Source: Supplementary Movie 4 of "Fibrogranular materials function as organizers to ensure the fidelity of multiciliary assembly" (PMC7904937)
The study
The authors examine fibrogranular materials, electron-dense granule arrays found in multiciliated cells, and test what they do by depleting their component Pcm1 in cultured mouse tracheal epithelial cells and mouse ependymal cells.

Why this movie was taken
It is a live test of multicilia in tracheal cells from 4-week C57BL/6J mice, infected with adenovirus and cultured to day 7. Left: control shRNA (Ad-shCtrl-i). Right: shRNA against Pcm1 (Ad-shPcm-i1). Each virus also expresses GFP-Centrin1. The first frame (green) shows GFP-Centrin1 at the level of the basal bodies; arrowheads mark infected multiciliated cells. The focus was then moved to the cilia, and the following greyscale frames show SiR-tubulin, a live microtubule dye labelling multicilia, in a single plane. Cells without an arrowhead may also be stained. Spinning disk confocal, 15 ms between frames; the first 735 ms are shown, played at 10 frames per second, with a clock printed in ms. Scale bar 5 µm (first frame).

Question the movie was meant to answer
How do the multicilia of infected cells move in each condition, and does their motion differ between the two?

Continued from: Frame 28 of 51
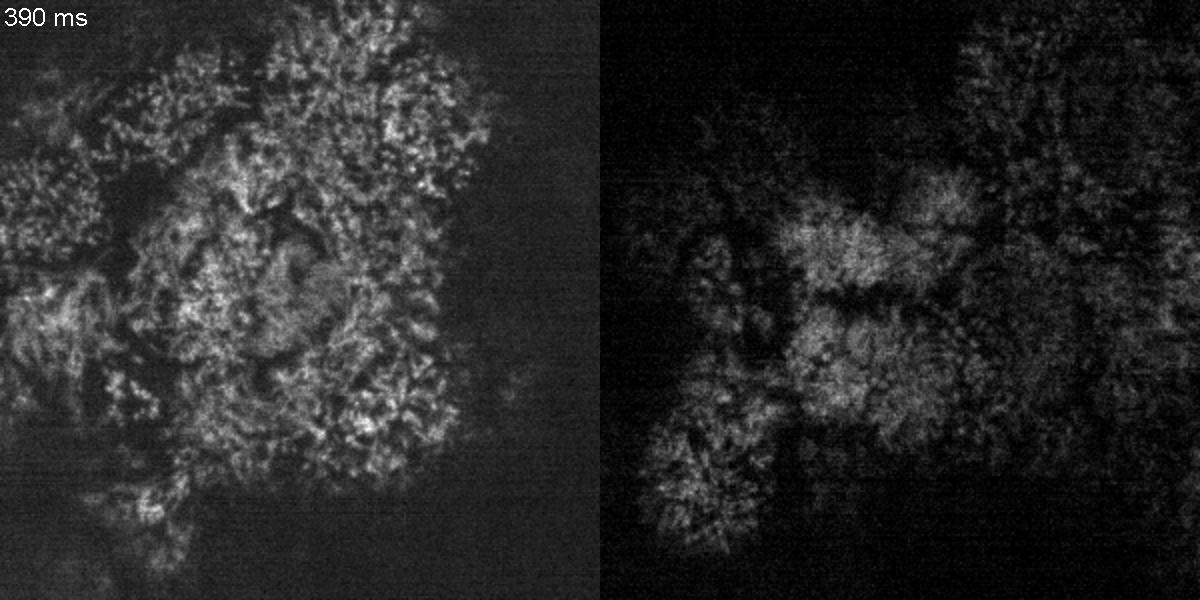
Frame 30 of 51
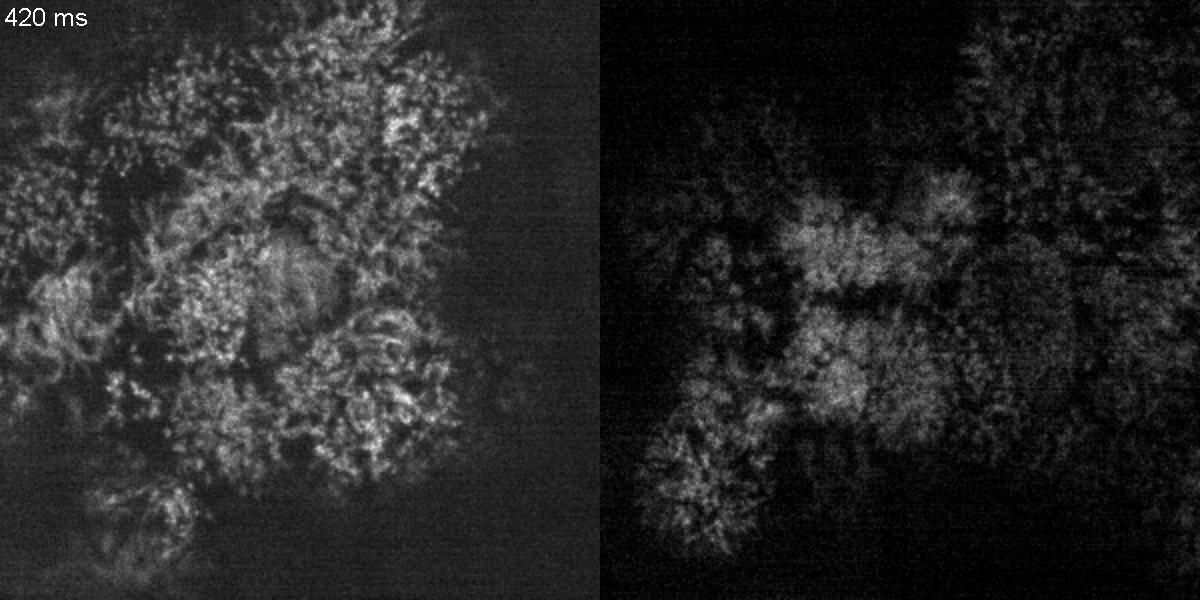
Control cilia launch another sweep, and neighbouring patches again take part at different phases. Along the central group's border, axonemes shift from mixed short texture at 390 ms to long, aligned filaments at 405-420 ms, reopening the crescent gap. All control cells again change about twice as much as usual between 390 and 405 ms, as at 165-180 ms, so an image is probably missing and the abruptness says nothing about stroke speed. This gap opened at about 180 and 285-300 ms, so three sweeps now give a fairly consistent 105-120 ms beat, or 8-10 Hz. The central tuft draws out into fine streaks, and a dark cleft separates it from the dotted tuft beside it. In the large lower tuft, some axonemes lie down as curved arcs at 420 ms while the rest stay dotted, so its cilia probably do not all bend together. The isolated cell loosens at 405 ms and opens around a hollow at 420 ms, about 90-105 ms after its last hollow.

The bright, marked Pcm1-shRNA tufts keep their patterns. The unmarked edge cell's ciliary bundle starts a second inward swing by 420 ms.

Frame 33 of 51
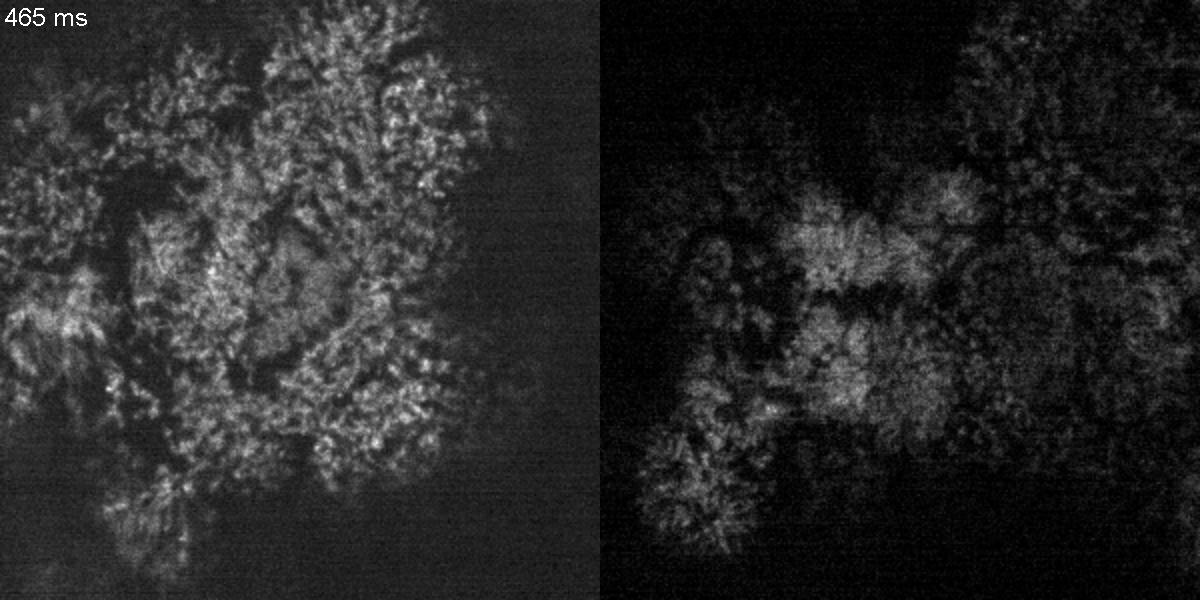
Control cilia finish the sweep begun at about 405 ms and swing back, while cells with different rhythms continue independently. Along the central group's border, the long, aligned axonemes of 420 ms shorten into mixed texture by 435 ms and the crescent gap largely fills by 465 ms, so each sweep occupies only part of the beat. The central tuft is rounded at 435-450 ms and cleft again at 465 ms, 75 ms after its last cleft, which supports about 11-13 Hz. The outer-edge cell's pattern goes on repeating about every 105-110 ms, as the isolated cell's does, and the border patch takes about 110-120 ms. The central tuft thus cannot stay in phase with its slower neighbours, whereas cells of similar period could hold a fixed offset. The large lower tuft's arcs break up by 435 ms, and the isolated cell draws its open cilia into a narrower, nearly parallel bundle by 465 ms.

The bright, marked Pcm1-shRNA tufts retain their patterns and gaps. At the far edge, the unmarked cell's bundle completes its inward swing, roughly 350 ms after the first, so this cell beats at only about 3 Hz.

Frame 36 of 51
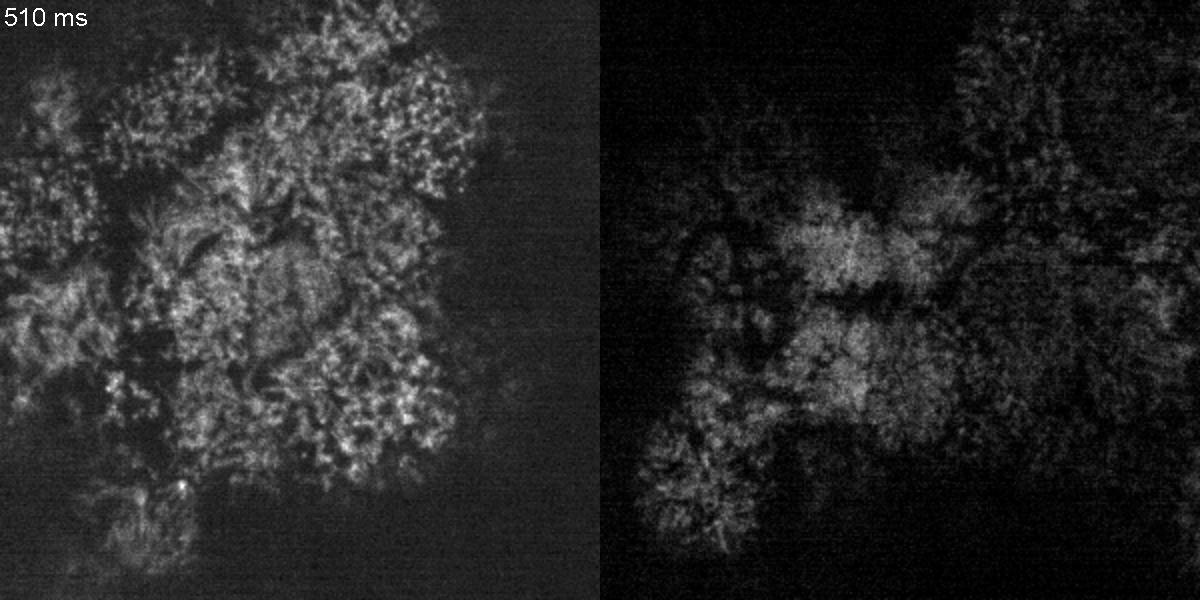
Control cilia begin another sweep on schedule. Along the central group's border, axonemes in short, mixed texture at 465-480 ms lengthen by 495 ms and lie down as curved, aligned filaments by 510 ms, reopening the crescent gap. With earlier openings at about 180, 285-300 and 405 ms, this fourth keeps the patch near 9 Hz. The patch changes by about as much in each 15 ms step whether its gap is opening or closing, so a fast power stroke and a slow recovery cannot be told apart here.

The central tuft goes from cleft at 465 ms through long, fine streaks at 480-495 ms to its rounded form at 510 ms, 60-75 ms after it last showed it, so its rhythm stays somewhat faster. The outer-edge cell's parallel bands curve and break up by 495-510 ms. The isolated cell is compact at 480 ms, loosens at 495 ms and spreads into a fan by 510 ms. The coarse spots stay fixed.

The bright, marked Pcm1-shRNA tufts keep their patterns and gaps through nearly five control beats. The unmarked edge cell's cilia stay at the inward end of their slow swing.

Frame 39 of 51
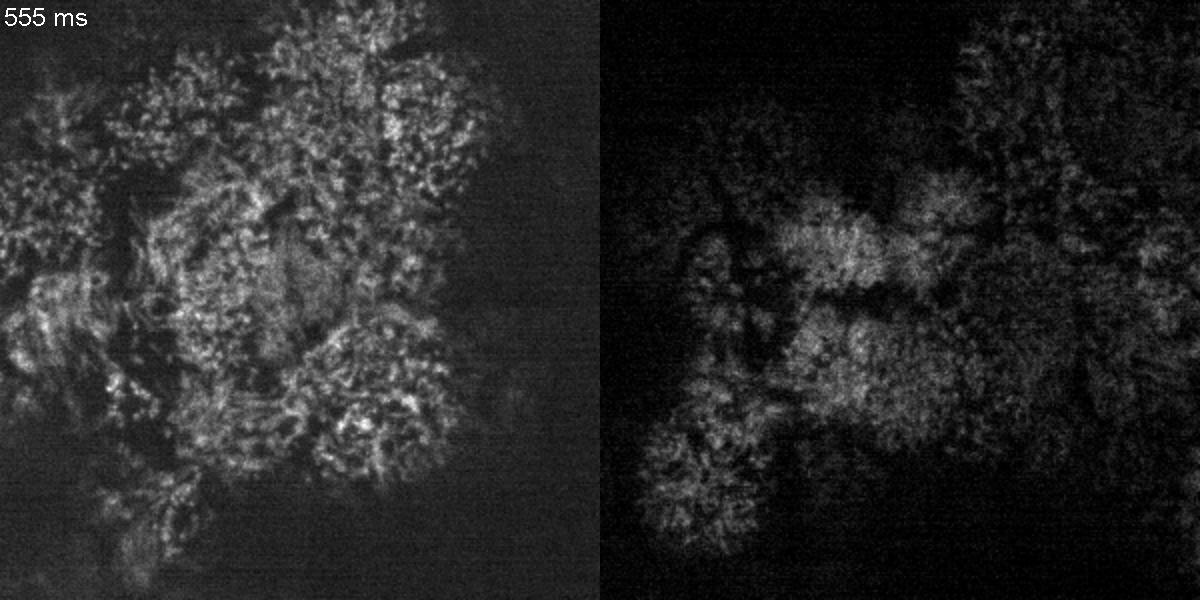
Control cilia swing back from the 510 ms sweep as other patches enter their own strokes. Along the central group's border, the crescent gap stays open through 525 ms and narrows by 540-555 ms, while some axonemes remain bundled at the outer edge, so not all of the patch returns at once. The central tuft is rounded at 525-540 ms and split by a cleft at 555 ms, 75-90 ms after the cleft at 465 ms, matching its faster rhythm. In the large lower tuft, axonemes beside the central tuft lie down as curved arcs at 540-555 ms while the rest stay dotted, again suggesting partial coordination.

The outer-edge cell re-forms parallel bands at 540-555 ms, within its usual 105-110 ms rhythm. The isolated cell's fan opens around a hollow at 540 ms and straightens into parallel filaments by 555 ms, the order it has followed in each beat.

The bright, marked Pcm1-shRNA tufts keep their patterns and the gap between the bright pairs. The unmarked edge cell's cilia are still swung inward.

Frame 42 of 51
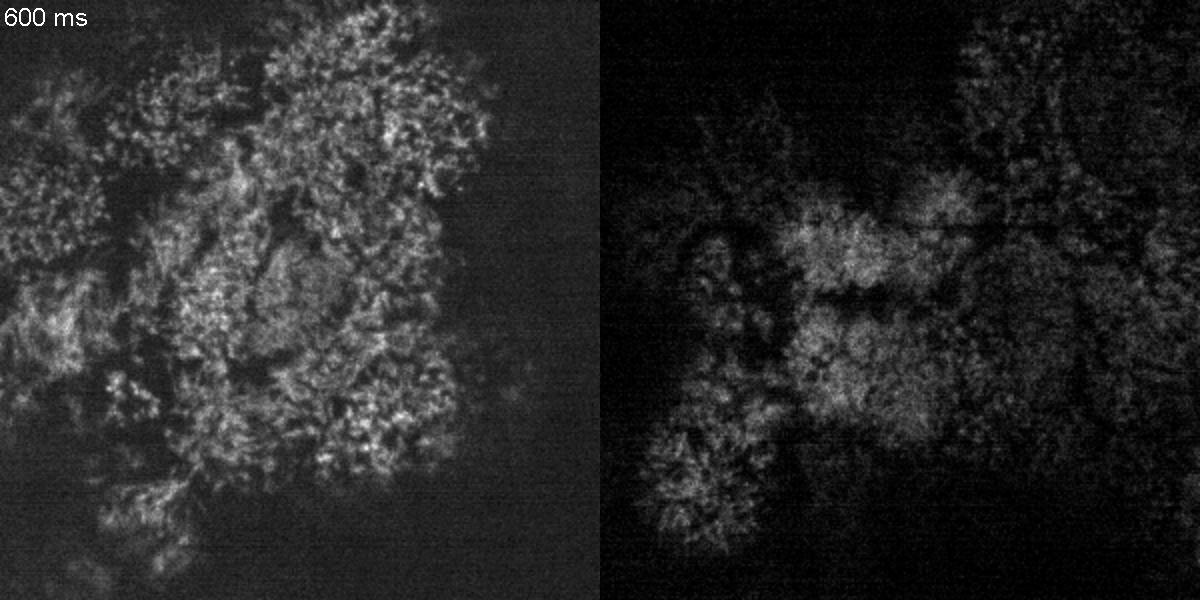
Control cilia finish recovering from the 510 ms sweep while faster cells come round again. Along the central group's border, axonemes still curved and partly aligned at 555-570 ms shorten into mixed texture by 585-600 ms, so the patch spends much of each beat returning to its starting form, but with no sign that it moves more slowly then. The central tuft draws out into fine streaks at 570 ms and is sharply rounded again by 600 ms, 75-90 ms after it last had that form, so its 11-13 Hz rhythm holds.

The isolated cell folds its parallel filaments into a compact tuft by 585-600 ms, about 105 ms after its last. The outer-edge cell's parallel bands bow at 585 ms and splay by 600 ms. In the large lower tuft, the arcs beside the central tuft break up and its clear edge is lost by 600 ms. The coarse spots remain fixed, like a built-in control against stage drift.

The bright, marked Pcm1-shRNA tufts keep their patterns and the gap between the bright pairs. The unmarked edge cell's bundle starts swinging outward again.

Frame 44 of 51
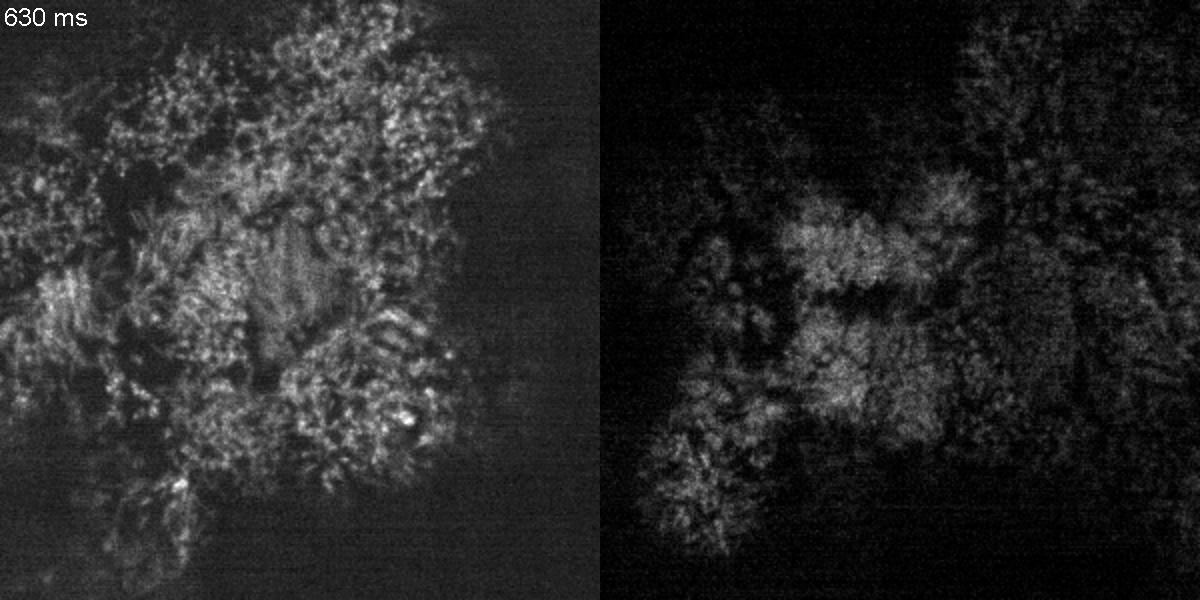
Control cilia launch another stroke. Along the central group's border, mixed short axonemes at 600 ms become long, curved, aligned filaments by 615 ms, with a dark gap behind them, then shorten and splay by 630 ms. This fifth sweep comes about 105 ms after the one at 510 ms, so the patch holds near 9 Hz. Its abrupt onset should not be read as a fast stroke, because every control cell changes about twice as much as usual between 600 and 615 ms, as if a third image were missing. The central tuft passes from rounded to long, parallel streaks by 630 ms, 60-75 ms after its last streaked phase. The outer-edge cell re-forms parallel bands, and the large lower tuft lays down arcs along only one margin, still bending piecemeal. The isolated cell goes from compact at 600 ms to open around a hollow at 630 ms, 210 ms after it did so at 420 ms, consistent with two beats of about 105 ms.

The bright, marked Pcm1-shRNA tufts keep their patterns. At the far edge, the unmarked cell's ciliary bundle completes its second outward swing, travelling about 3 µm since 585 ms, a real but slow sweep.

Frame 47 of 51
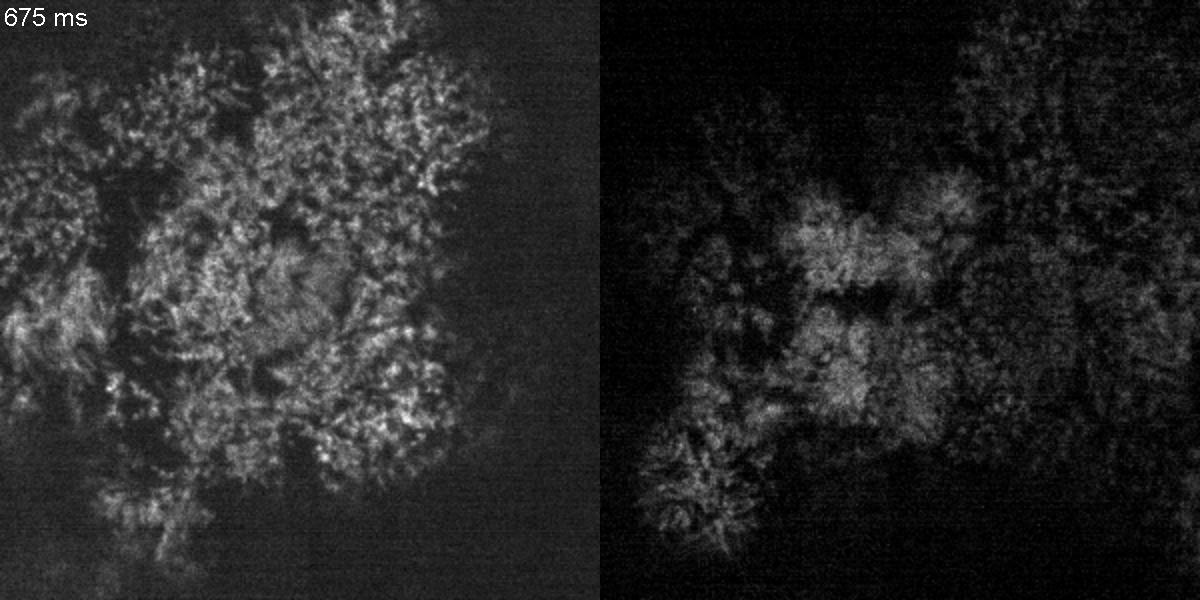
Control cilia recover from the 615 ms stroke while cells with other rhythms move on. Along the central group's border, the long axonemes have shortened into mixed texture by 645 ms and stay so to 675 ms, with no new sweep, so the patch is between strokes. The central tuft's parallel streaks fade by 645 ms, and it becomes compact and finely textured by 660-675 ms, 60-75 ms by the clock after it last had that form, in keeping with its earlier 11-13 Hz. The outer-edge cell keeps its bands through 645 ms and splays them by 675 ms. The isolated cell goes from hollow to parallel bundle at 660 ms to compact tuft at 675 ms, the same order and nearly the same time as after 420 ms, so its dynein-driven waveform is closely repeated.

The bright, marked Pcm1-shRNA tufts keep their patterns and the gap between the bright pairs. One cell of the lower pair still shifts its filaments slowly and slightly, without any sweep. The unmarked edge cell's cilia stay at the outward end of their swing.

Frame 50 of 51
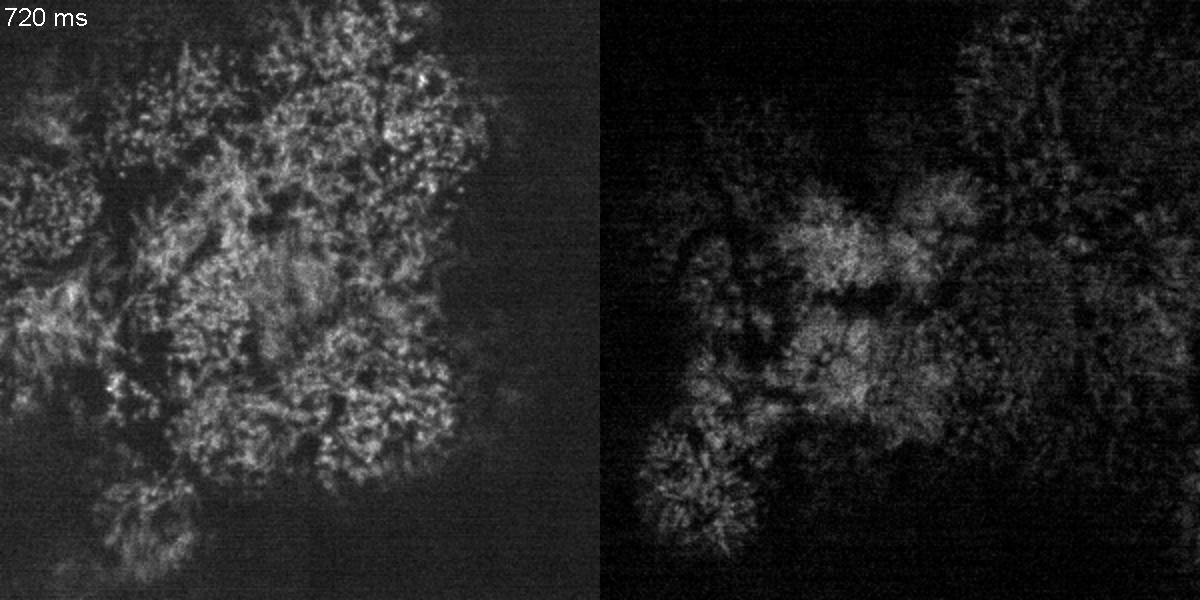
Control cilia launch another stroke. Along the central group's border, mixed short axonemes begin to loosen and curve at 690 ms, align by 705 ms and lie as long oblique filaments by 720 ms, with the crescent gap behind them. This sixth sweep peaks about 105 ms after the one at 615 ms, so the patch is still near 9 Hz; with no image missing here, the stroke is seen to develop over 30-45 ms. The central tuft draws into parallel streaks at 705 ms, 75 ms after its last streaked phase, keeping its faster rhythm. The isolated cell opens into a hollow ring by 720 ms, about 90 ms after its last.

The bright, marked Pcm1-shRNA tufts keep their patterns and gaps. Across some six control beats, their axonemes persist but barely bend in this plane. Pcm1 loss thus probably impairs motility more than cilium formation, although out-of-plane motion cannot be excluded. Other work gives a possible route: Pcm1-knockout tracheal cultures had fewer dynein motors and dynein assembly and docking factors at day 7, yet beat at normal frequency (PMC9998092).

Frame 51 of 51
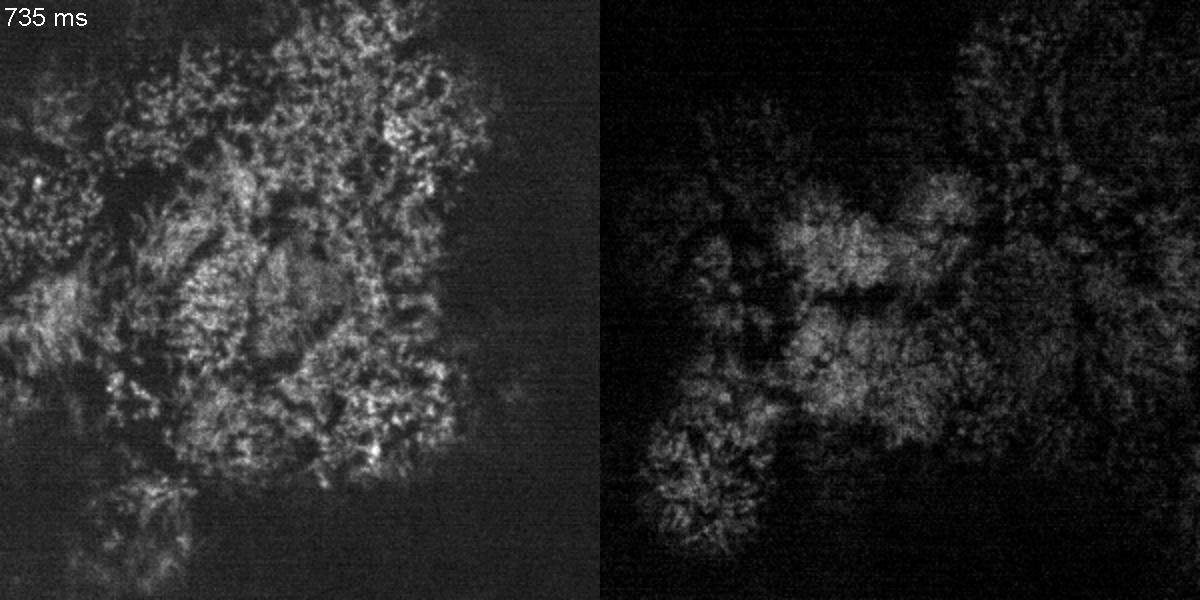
Control cilia are still mid-stroke as the record ends. Along the central group's border, axonemes remain curved and aligned and the crescent gap stays open at 735 ms, so the sixth sweep lasts beyond the 720 ms peak I gave it. The central tuft regains a sharper edge, with clefts beside and within it, 60-75 ms after its last compact form, in keeping with its faster rhythm. The outer-edge cell's splayed filaments draw into parallel bands, and the isolated cell's hollow ring gives way to filaments leaning toward one side. The coarse spots have not moved.

The bright, marked Pcm1-shRNA tufts keep their patterns and gaps. Over 735 ms, then, the control cells that could be timed beat at roughly 8-13 Hz, each on its own schedule, while marked Pcm1-shRNA cells are immobile or shift only slowly, and an unmarked cell at the edge of their field sweeps at about 3 Hz. Defective axonemes or poorly delivered motility proteins could explain the marked cells, but one plane and one field per condition cannot distinguish them.

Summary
Multiciliated tracheal cells build many basal bodies, each templating an axoneme that dynein bends to move fluid. GFP-Centrin1 puncta in the first frame show that infected cells in both conditions have amplified centrioles. SiR-tubulin at 0 ms shows many of them ciliated.

From 15 ms, control cilia alternate between dots, probably shafts crossing the plane, and aligned streaks lying in it. The isolated infected cell repeats the same order of hollow, parallel curtain and compact tuft about every 105-110 ms (9-10 Hz), as does the outer-edge cell's pattern. The patch bordering the central group sweeps at about 180, 285-300, 405, 510, 615 and 720 ms, 8-9 Hz. The central tuft repeats about every 80 ms, near 12-13 Hz. Neighbouring cells differ in phase and sometimes in period. Every control cell jumps at 165-180, 390-405 and 600-615 ms, as if an image were missing each time, so abrupt sweeps there do not show fast strokes, and frequencies carry a few per cent of uncertainty.

Most bright, marked Pcm1-shRNA tufts hold a fixed pattern from 0 to 735 ms: it stays about 0.9 correlated over 240 ms, while beating control tufts fall to 0.2-0.6 within 60 ms. Two marked cells, one in the lower bright pair and a dim one, shift slowly and slightly.

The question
Control infected cells beat repeatedly, most clearly the isolated cell (frames 5, 14, 25 and 45); tufts over other infected control cells, including the large lower tuft, also move throughout but are harder to time. The central and outer-edge cells carry no arrowhead, so they show healthy beating but not the effect of the control virus. Marked Pcm1-shRNA tufts show no sweep across six or more control beats (compare frames 14, 28, 39 and 51).

The movie answers yes for these fields: motion clearly differs. One field each, weaker signal in the Pcm1-shRNA field and a single plane cannot establish how general this is or reveal the mechanism. Elsewhere, Pcm1-knockout ependymal cilia beat slowly and without coordination, but knockout tracheal cultures beat at normal frequency despite reduced dynein-related proteins at day 7 (PMC9998092), so acute depletion, timing or culture may matter.

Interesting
First, an unmarked cell at the far edge of the Pcm1-shRNA field swings its ciliary bundle about 4 µm in, out and in again, at about 3 Hz (frames 11, 26, 36 and 47). I am confident of the motion and of its slowness compared with controls, not of its cause: it could carry undetected virus, or local conditions could slow it. It shows that slow sweeps are detectable here, which strengthens the case that the marked tufts are nearly still. Pcm1 staining of the same cells, and mixing knockdown with uninfected cells, would test this.

Second, a control cell with coarse Centrin1 clumps has sparse tubulin spots that stay fixed while neighbours beat. These may be stubby, immature cilia or non-ciliary microtubules; the lack of movement is fairly certain, their identity is not. Acetylated tubulin staining, electron microscopy and imaging over days would distinguish them.

Third, adjacent control cells beat out of phase, and the central tuft is faster than its neighbours, suggesting weak intercellular coupling, perhaps from incomplete planar alignment at day 7. The phase differences are clear, but the periods rest on 15 ms sampling. Longer, faster recordings, basal-foot orientation maps and imposed flow would test this.

